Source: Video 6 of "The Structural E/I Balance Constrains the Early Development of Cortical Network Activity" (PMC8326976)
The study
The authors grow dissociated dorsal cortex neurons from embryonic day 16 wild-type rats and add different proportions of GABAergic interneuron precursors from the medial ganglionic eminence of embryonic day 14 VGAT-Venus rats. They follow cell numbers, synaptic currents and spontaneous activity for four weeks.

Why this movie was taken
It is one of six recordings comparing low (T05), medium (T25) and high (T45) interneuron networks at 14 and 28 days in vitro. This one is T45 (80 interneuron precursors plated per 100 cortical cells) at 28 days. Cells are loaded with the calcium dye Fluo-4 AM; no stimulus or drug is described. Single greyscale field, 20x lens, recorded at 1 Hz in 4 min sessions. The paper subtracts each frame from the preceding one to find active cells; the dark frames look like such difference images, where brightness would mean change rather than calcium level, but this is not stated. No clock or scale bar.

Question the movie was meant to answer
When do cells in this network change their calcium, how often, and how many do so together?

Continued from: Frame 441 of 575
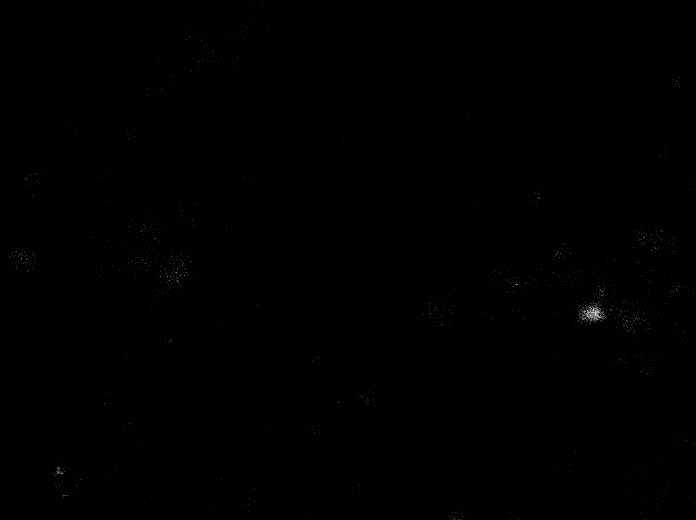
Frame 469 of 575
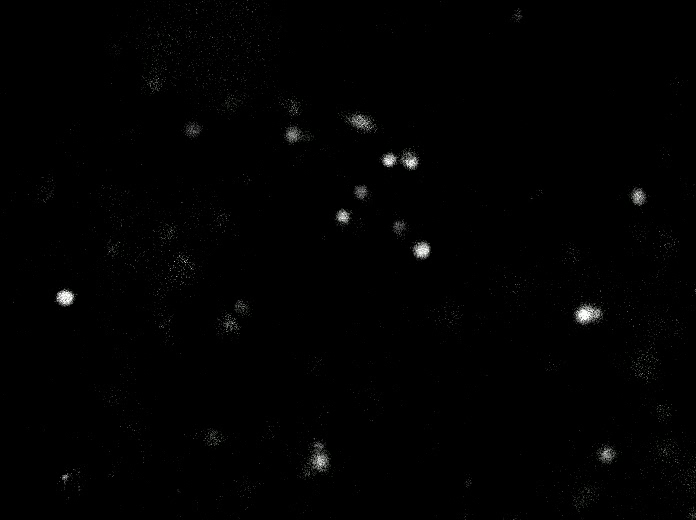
The network has ignited another broad burst, about 13 seconds after the one at frame 437, with roughly twenty somata raising calcium together. The left-hand cell, upper-central band, touching pair and low group again take part, so the assembly keeps the same core from burst to burst, probably through recurrent glutamatergic connections. The lower-left cell barely flickers and the somata fill evenly, which favours calcium entry over movement. The large cluster cell stays at noise.

Beforehand the right-hand burster changed at frame 447 and surged nearly alone at frames 455 and 464, with near-quiet at 460, while the rest of the assembly showed no build-up. Its surge at 464 came two seconds before the burst, but that at 455 was followed by nothing, so it is an unlikely sufficient trigger. It is active within the burst too. Its signal now peaks toward its left side, with a weaker right side, whereas at 447 and 464 the right side led, which supports two touching cells recruited unequally.

A cell at the far right edge surged alone at frame 450. The short gap before this burst, like the one after frame 403, shows that broad bursts are now recurring every ten to fifteen seconds.

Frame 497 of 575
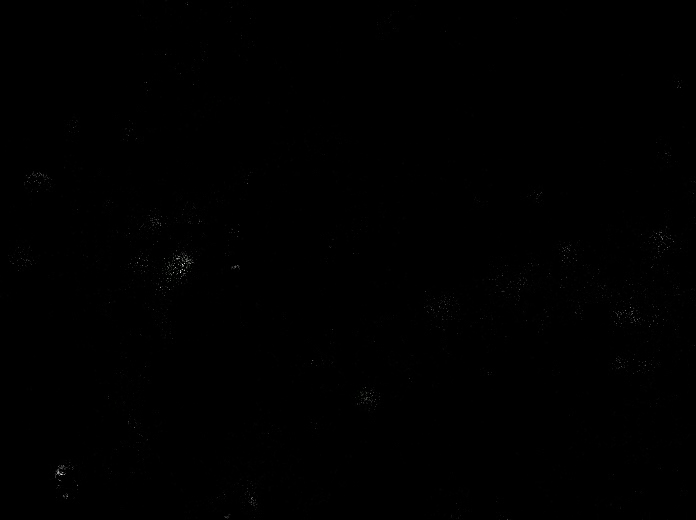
The network dropped from one broad burst into sparse firing, ignited again about ten seconds later, and has just fallen silent once more. The rise in the roughly twenty cells recruited at frame 469 was over by frame 474, and the assembly stayed near noise at 478. At frame 493 more than twenty-five somata filled together, including the left-hand cell, the whole upper-central band, a strong low group and a cell below the cluster with visible processes. One picture later none of them is rising, as expected if synchronous excitation fails quickly. In cultures with inhibition blocked, synaptic depression was inferred to end bursts and slower adaptation to delay the next (PMC3795681); GABA release could also contribute here, but the frames cannot rank them.

The right-hand burster surged intensely at frame 483 with no visible partners and was quiet by 488, then joined the burst. It fired alone between two bursts, so it probably runs on its own excitability or private input as well as the network's. Both lobes filled, so its two probable cells can be recruited together as well as unequally.

The left member of the lower-middle pair and one of the touching upper pair changed weakly at frames 488 and 492, just before ignition. Now only a faint lower-middle cell shows above its usual grain.

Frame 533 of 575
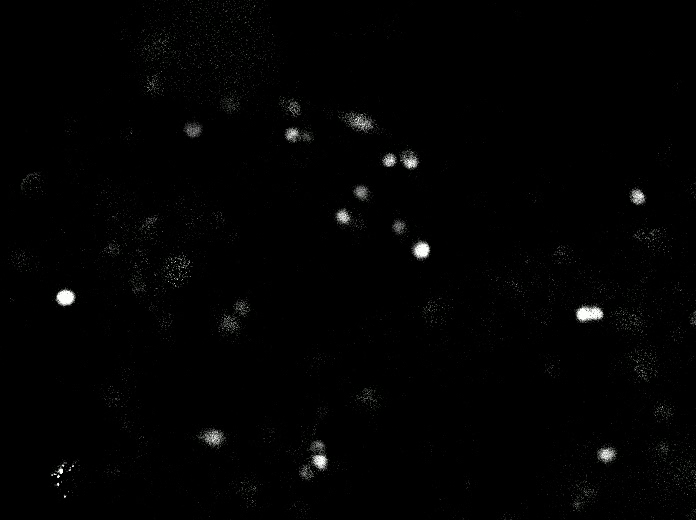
The network has ignited another broad burst, about 16 seconds after the one at frame 493, with roughly twenty-five somata raising calcium together after sparse firing. The left-hand cell, the upper-central band and its spindle-shaped neuron are recruited again, consistent with a stable assembly joined by recurrent glutamatergic synapses. The lower-left cell is flickering, but so many evenly filled somata point to calcium entry. The large cluster cell stays at its usual grain.

The lower-middle pair rose on its own at frame 505. At frame 512 the left-hand cell, one of the touching pair and the right-hand burster formed a brief partial group that did not spread. The burster was intense alone at frame 515 and quiet by 521. At frame 525 round cells and debris across the field brightened together, a movement and not firing. The burster and a compact right-of-centre cell then changed at frame 529, one picture before ignition, while the rest of the assembly stayed near noise. Either could have contributed to ignition, or the disturbance might have, but both cells have often fired without a burst.

The burster has now joined the group, with two strong lobes divided by a notch, further support for two touching cells.

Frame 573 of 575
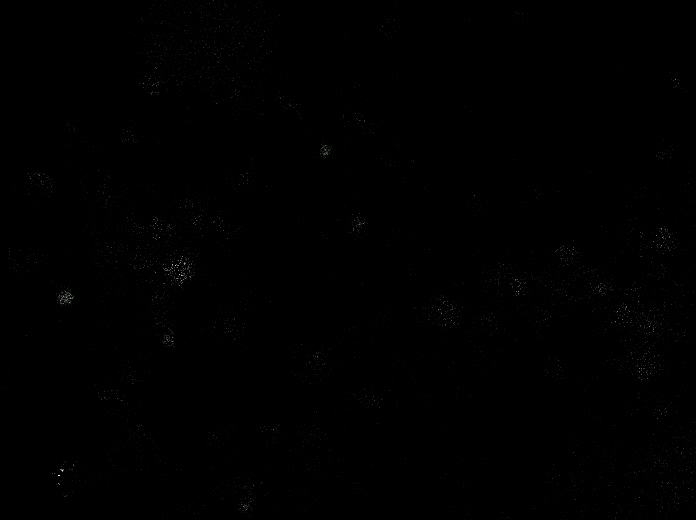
The network left its broad burst and re-engaged its assembly only in part, with no further broad burst in the last 17 seconds. The recruited somata had stopped rising by frame 540. The right-hand burster kept firing alone, its right lobe at frames 537 and 542 and its left lobe at 544, the clearest sign that it is two touching cells. At frame 549 the left-hand cell surged with one of the touching upper pair, the left member of the lower-middle pair and, weakly, its partner and the spindle-shaped neuron. At frame 560 the left-hand cell, the right-hand soma and a central soma filled moderately. As at frames 236 and 271, these look like ignitions that failed to spread to the upper-central band, through incomplete recovery or inhibition, neither of which is measured here.

The lower-middle pair rose weakly at frame 563. The left-hand cell changed again at 566, filling evenly while round cells showed same-sided crescents and the lower-left cell flickered, so calcium change explains its signal better than the slight shift does. The right-hand burster surged strongly once more at 568. Now only the left-hand cell and two small somata, one upper-central and one below the cluster, change faintly.

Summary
This cortical culture combines glutamatergic projection neurons with many added GABAergic interneurons. Recurrent excitation can spread firing between cells, and each spike burst admits calcium that Fluo-4 reports. The file holds 237 distinct pictures, each shown for two or three frames, which matches about four minutes at 1 Hz. The pictures behave like frame-to-frame differences that keep only increases: cells that have just fired lose even their grain for about two seconds after a burst and up to six after a strong solo surge, as expected while calcium falls.

With no stimulus described, the network fired broad bursts at frames 35, 102, 139, 190, 221, 254, 314, 355, 381, 403, 437, 469, 493 and 533, each recruiting roughly thirteen to thirty-five somata within one picture. Partial groups of about five to ten cells appeared near frames 12, 52, 77, 122, 144, 175, 236, 271, 284, 301, 512, 549 and 560. Between them cells fired alone or in pairs. Recurrent glutamatergic excitation probably ignites the bursts; inhibition, synaptic depression or slow potassium currents may end them, but none was measured.

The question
Cells change calcium at three scales: alone or in pairs, in partial groups, and in fourteen broad bursts. Burst gaps ran from 9 to 28 seconds, averaging about 16 (coefficient of variation about 0.36), so they were irregular without being random-looking; rat cultures with inhibition blocked gave about 0.5 (PMC3795681). In about 60% of pictures no more than two cells rose. Silent cells cannot be counted, so participating fractions remain open, and sudden field shifts (frames 100, 185, 525) mimic mass activity. In the companion low-interneuron recording at 28 days, bursts lit a larger share of the field and the intervals were almost silent; one field per condition, with unknown display scaling, cannot show that interneuron proportion is the cause.

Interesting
First, the assembly has two kinds of member. Several upper-central and right-hand cells rose in nearly every broad burst and almost never outside one, while the left-hand cell joined all fourteen and also surged often without them. Ignition looks nearly all-or-none for the first kind, and partial groups may be ignitions that fail. My confidence in the pattern is high, in the cause low; partial GABA-A block would test whether inhibition stops the spread.

Second, two lower-middle cells form a separate unit. The round cell rose clearly 27 times, 25 of them with its spindle-shaped partner, against at most 11 under time-shifted comparison, yet it joined only three broad bursts. Shared input or a direct connection could explain this; paired recording would separate them.

Third, the right-hand burster is probably two touching cells, since each lobe can rise alone. It surged strongly outside bursts nineteen to twenty seconds' worth of times less than it could by chance trigger them: only three solo surges (frames 402, 432, 464) came one or two seconds before a burst, no more than coincidence predicts. It may be intrinsically bursting, weakly connected or an interneuron; Venus identification would help.

Fourth, a central cell rose for about five seconds around frame 379 with branched processes lit, far slower than the one-second rises elsewhere. It may be glial, since glial calcium signals are slow (PMC11727817); my confidence is low, and tetrodotoxin would test it. The three field shifts were each followed within one to three seconds by a broad burst, possibly a mechanical trigger, but three cases prove little.

